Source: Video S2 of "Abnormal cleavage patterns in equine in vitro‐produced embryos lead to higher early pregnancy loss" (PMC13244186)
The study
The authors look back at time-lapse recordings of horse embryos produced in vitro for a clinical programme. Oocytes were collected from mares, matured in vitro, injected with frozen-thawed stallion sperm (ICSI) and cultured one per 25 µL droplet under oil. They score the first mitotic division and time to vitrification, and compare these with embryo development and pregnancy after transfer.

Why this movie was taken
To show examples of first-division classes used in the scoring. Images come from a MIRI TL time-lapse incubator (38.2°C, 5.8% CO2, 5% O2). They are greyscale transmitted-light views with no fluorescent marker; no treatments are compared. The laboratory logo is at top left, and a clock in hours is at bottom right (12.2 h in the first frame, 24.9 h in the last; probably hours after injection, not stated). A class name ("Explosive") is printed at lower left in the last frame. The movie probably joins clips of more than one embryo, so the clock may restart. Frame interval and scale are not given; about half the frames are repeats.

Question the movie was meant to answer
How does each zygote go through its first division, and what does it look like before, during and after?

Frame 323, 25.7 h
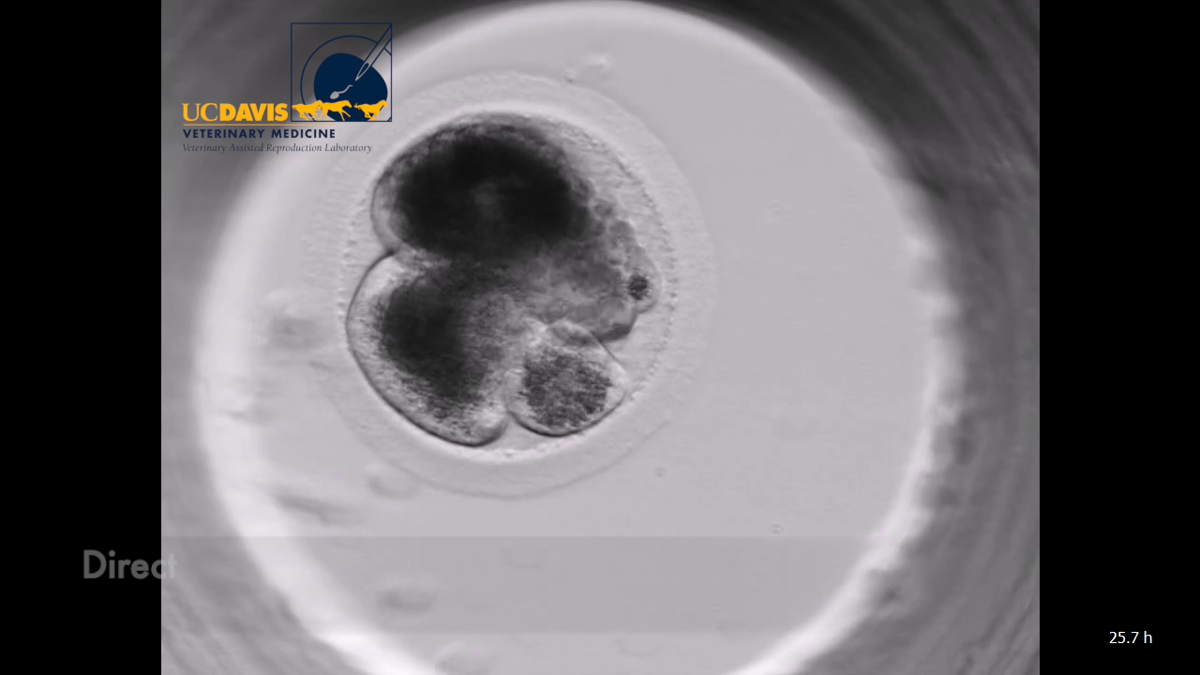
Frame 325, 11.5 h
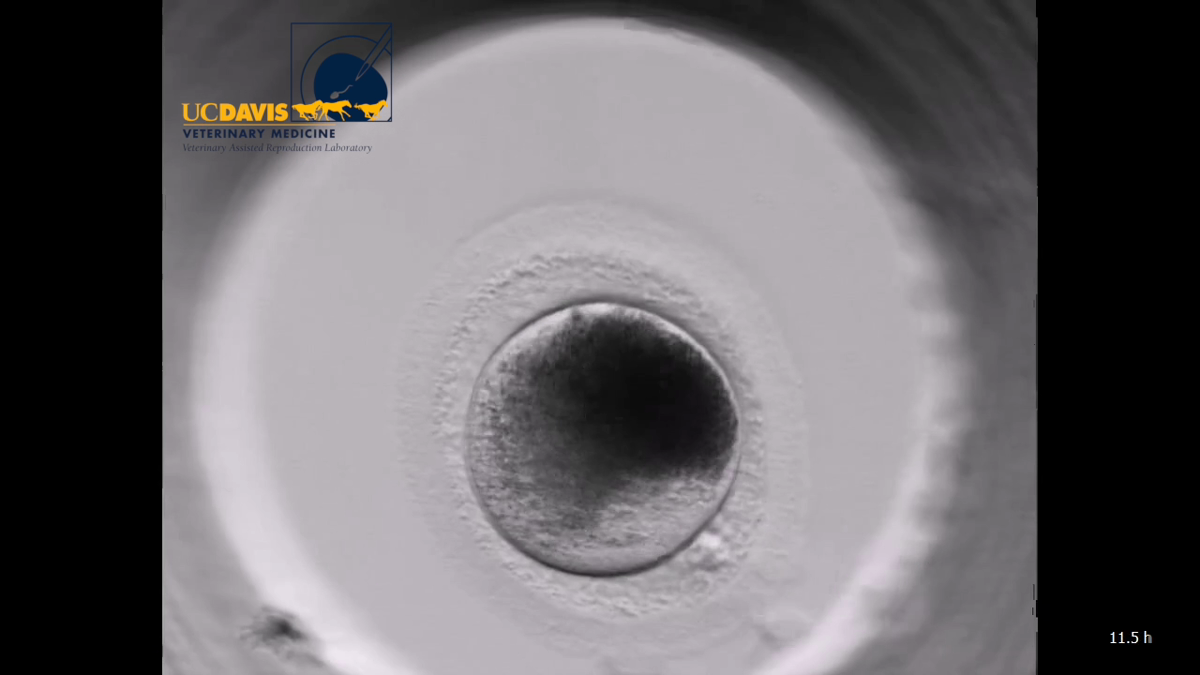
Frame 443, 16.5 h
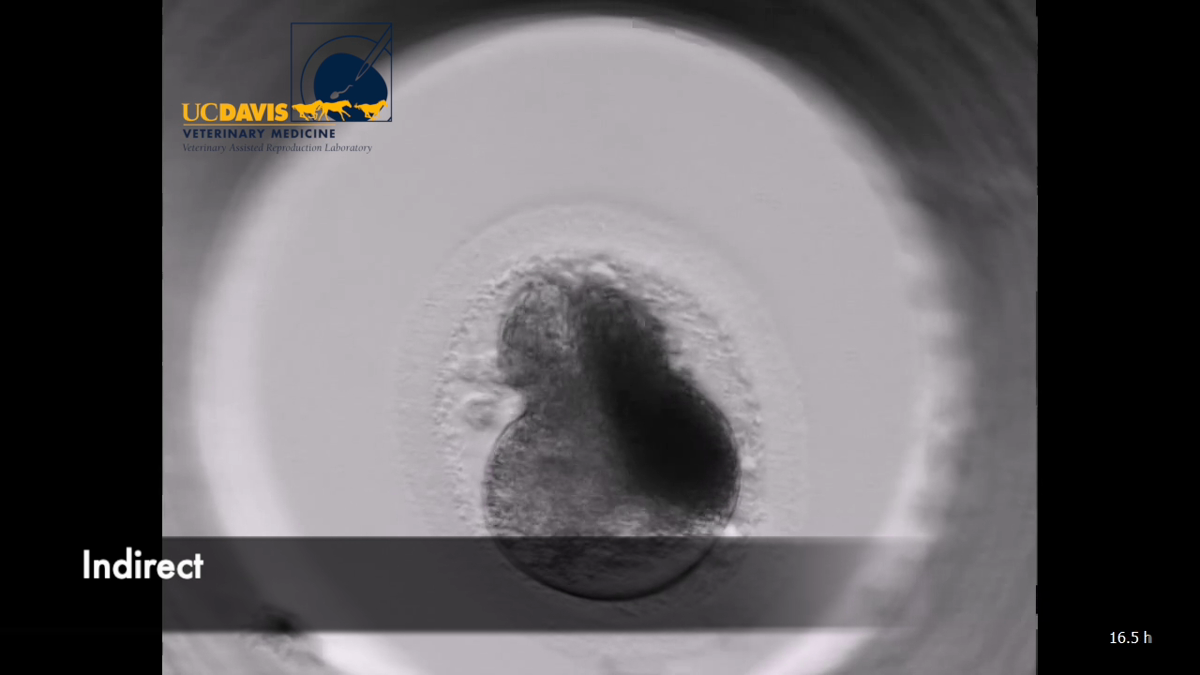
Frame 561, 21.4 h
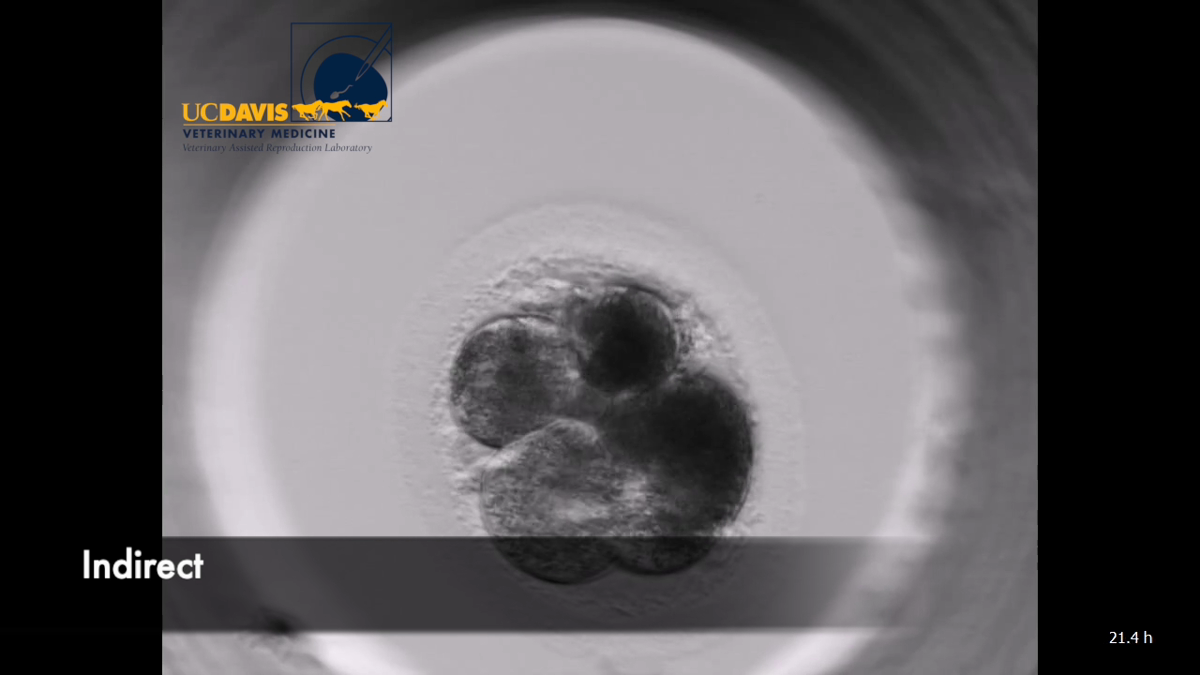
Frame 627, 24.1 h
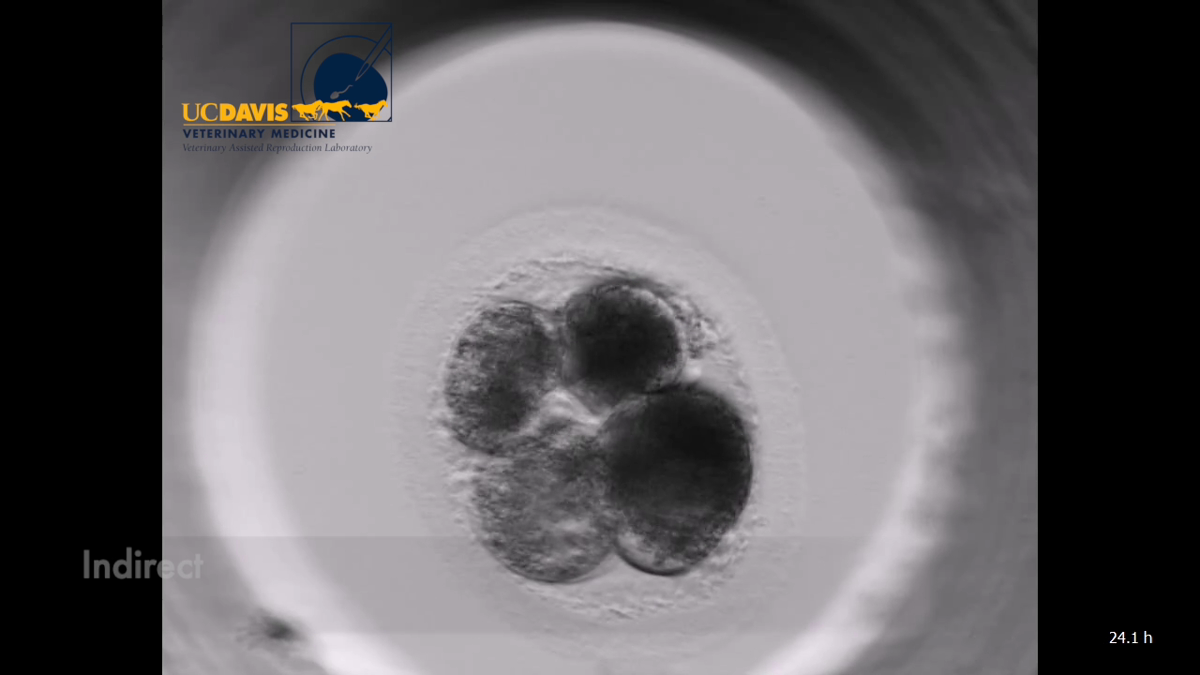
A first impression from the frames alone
The final four-lobed pattern looks like two crossing cuts, one near the reversed waist and one along the lipid border. Seen: the first waist (about 15.6-18.0 h) set apart a lobe that was pale on one side and lipid-rich on the other. It was reabsorbed into a smooth ovoid at 19.2 h. At 20.3-21.4 h notches return close to the old waist, and a second separation runs roughly along the border between lipid-rich and pale cytoplasm. This gives two pale and two dense lobes in a roughly square array. Inference: the cortex or spindle may remember the first waist, and the lipid border may coincide with a second spindle axis or a mechanically weak plane. A square array would suit a tetrapolar or paired spindle, but no spindle is visible. The notes cover the waist reuse but not the match between the other cut and the lipid border.

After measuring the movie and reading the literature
Horse egg squeezed, relaxed, then split in four
One horse zygote slowly pinched off a lobe, rounded up again and then split rapidly into four; two of the new notches lie near the old pinch and one cut roughly separates fat-rich from clear cytoplasm, but neither match is closer than chance could readily give in one embryo.

What is missing comes first. With no chromatin or spindle label, one focal plane and one indirect zygote, neither cortical memory nor lipid guidance can be tested as a cause. The two geometric tests that could be run did not exceed chance.

The zygote does show a waist, its loss, and then four lobes. The waist sets off a cap of about 26-28% of projected area, pale on one side and lipid-rich on the other. By 19.4 h the cell is a smooth ovoid; by 20.9-21.5 h it has two paler and two denser lobes. The clip is stable and unspliced.

All four notches are present by 19.8-19.9 h, so this is one four-way event, not two successive cuts. The left and right notches return about 17 and 5 degrees from the old ones; random rotation does as well 14% of the time. The lipid mass kept its direction through rounding, so memory is undemonstrated, not excluded. The other cut runs at 100-103 degrees. The fitted lipid border is close in angle, but it is curved and crosses the cut: 66 px to one side in the middle, 39 px to the other near the bottom. About 15-18% of arbitrary lines separate dense from pale as well. In Direct and Normal the figures are 45% and 61%, so the match appears in 1 of 3 zygotes measured.

The first waist itself reads differently from a division. In 4 of 4 zygotes the division is a motion burst 2.7-3.0 times the clip median. While this waist formed, motion reached 1.2-1.4 times, less than extrusion in the Direct clip; while it relaxed, 1.4-1.6 times. It deepened slowly, during extrusion, and its bridge always looked continuous. I infer, for this zygote only, a premitotic pseudofurrow followed by a multipolar first mitosis. The deep furrow lines and the livelier relaxation leave division plus fusion possible.

The paper defines indirect cleavage as fusion of two daughters and reports direct plus indirect in 17% (5/29) of abnormally cleaved blastocyst-forming embryos. Figure 1 shows only fusion; Figure 2 shows pregnancy. In cattle, reverse and multipolar first cleavage are known, sometimes with several abnormal events in one zygote, and separate spindles can give multiple furrows. What is left as new is the position and speed of the furrows in one embryo. Scoring waist speed and registered notch angles in the clinic's combined cases would test it.

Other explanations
1. True division into two cells, then fusion (the authors' definition of indirect). For: their label; deep furrow lines from both sides; livelier relaxation (1.6x). Against: bridge looks continuous, slow ingression, no division-like burst. Includes failed cytokinesis after a real mitosis, leaving two nuclei and a four-way second division; against that, the four-way cut at 19.7 h falls among the first divisions of Direct and Explosive (20.6, 19.0 h) and only 2.5-3.5 h after the waist. Together about 0.3.
2. Cortical memory of the first waist. For: two notches return within 17 and 5 degrees without in-plane turning. Against: 14% by chance; opposite shifts; n = 1. About 0.1; compatible with either account.
3. Furrow guided by the lipid border. For: fitted angles are close (100-103 against 103-120 deg). Against: 39-66 px divergence in opposite directions; 15-18% of angles do as well; Direct and Normal do not show it. About 0.05-0.1.
4. Lipid moves after the cut and sharpens the match. For: LR 0.52 to 0.61, UL 0.30 (frame 515) to 0.23 (589). Against: UR fell from 0.60 to 0.52, and LR was 0.65 before the cut, so the trend is mixed. Not established.
5. Drift, splice or label artefact: excluded within the clip.

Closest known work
Nearest: PMC10036495 (passages opened), bovine zygotes: reverse cleavage 1.6%, multipolar 19.2%, ruffling 13.1%, two or more such events in 3.5%. Same: reverse and multipolar first cleavage, sometimes combined. Different: its reverse class requires complete division; no furrow position or lipid. Left as new: only the positions and speeds in one horse zygote.
PMC13244186 (source, passages opened): direct plus indirect combinations in horses, no geometry.
PMC9604948 (opened): bovine reverse cleavage and direct cleavage to three or four.
PMC8563290 (opened): a bovine zygote with two spindles far apart showed multiple furrows and failed cytokinesis; labelled, a mechanistic lead only.
PMC9528162 (opened): bovine zygotes dividing into three or four with parental genomes segregating; mentions pseudo-cleavage.
PMC9356443 (opened): human reverse cleavage and ploidy.
PMC5575028 (opened): human tripolar mitosis.
PMC8713988 (abstract only): mouse zygote rounder-distorted-rounder shapes.
PMC11741683 (abstract only): unequal inheritance of animal and vegetal material at first cleavage in mouse.

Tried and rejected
Drift, splice and label-band artefact. In-plane cell turning. Lipid-border match at three thresholds, row-by-row offsets and random-line nulls, repeated in Direct and Normal. Notch reuse by random rotation. Lag and region dependence of motion: conclusion unchanged from 5 to 40 min. Automatic neck width was contaminated by debris and search-window edges and was not used. No usable pronuclei in the Indirect clip. Mask solidity did not report the waist.

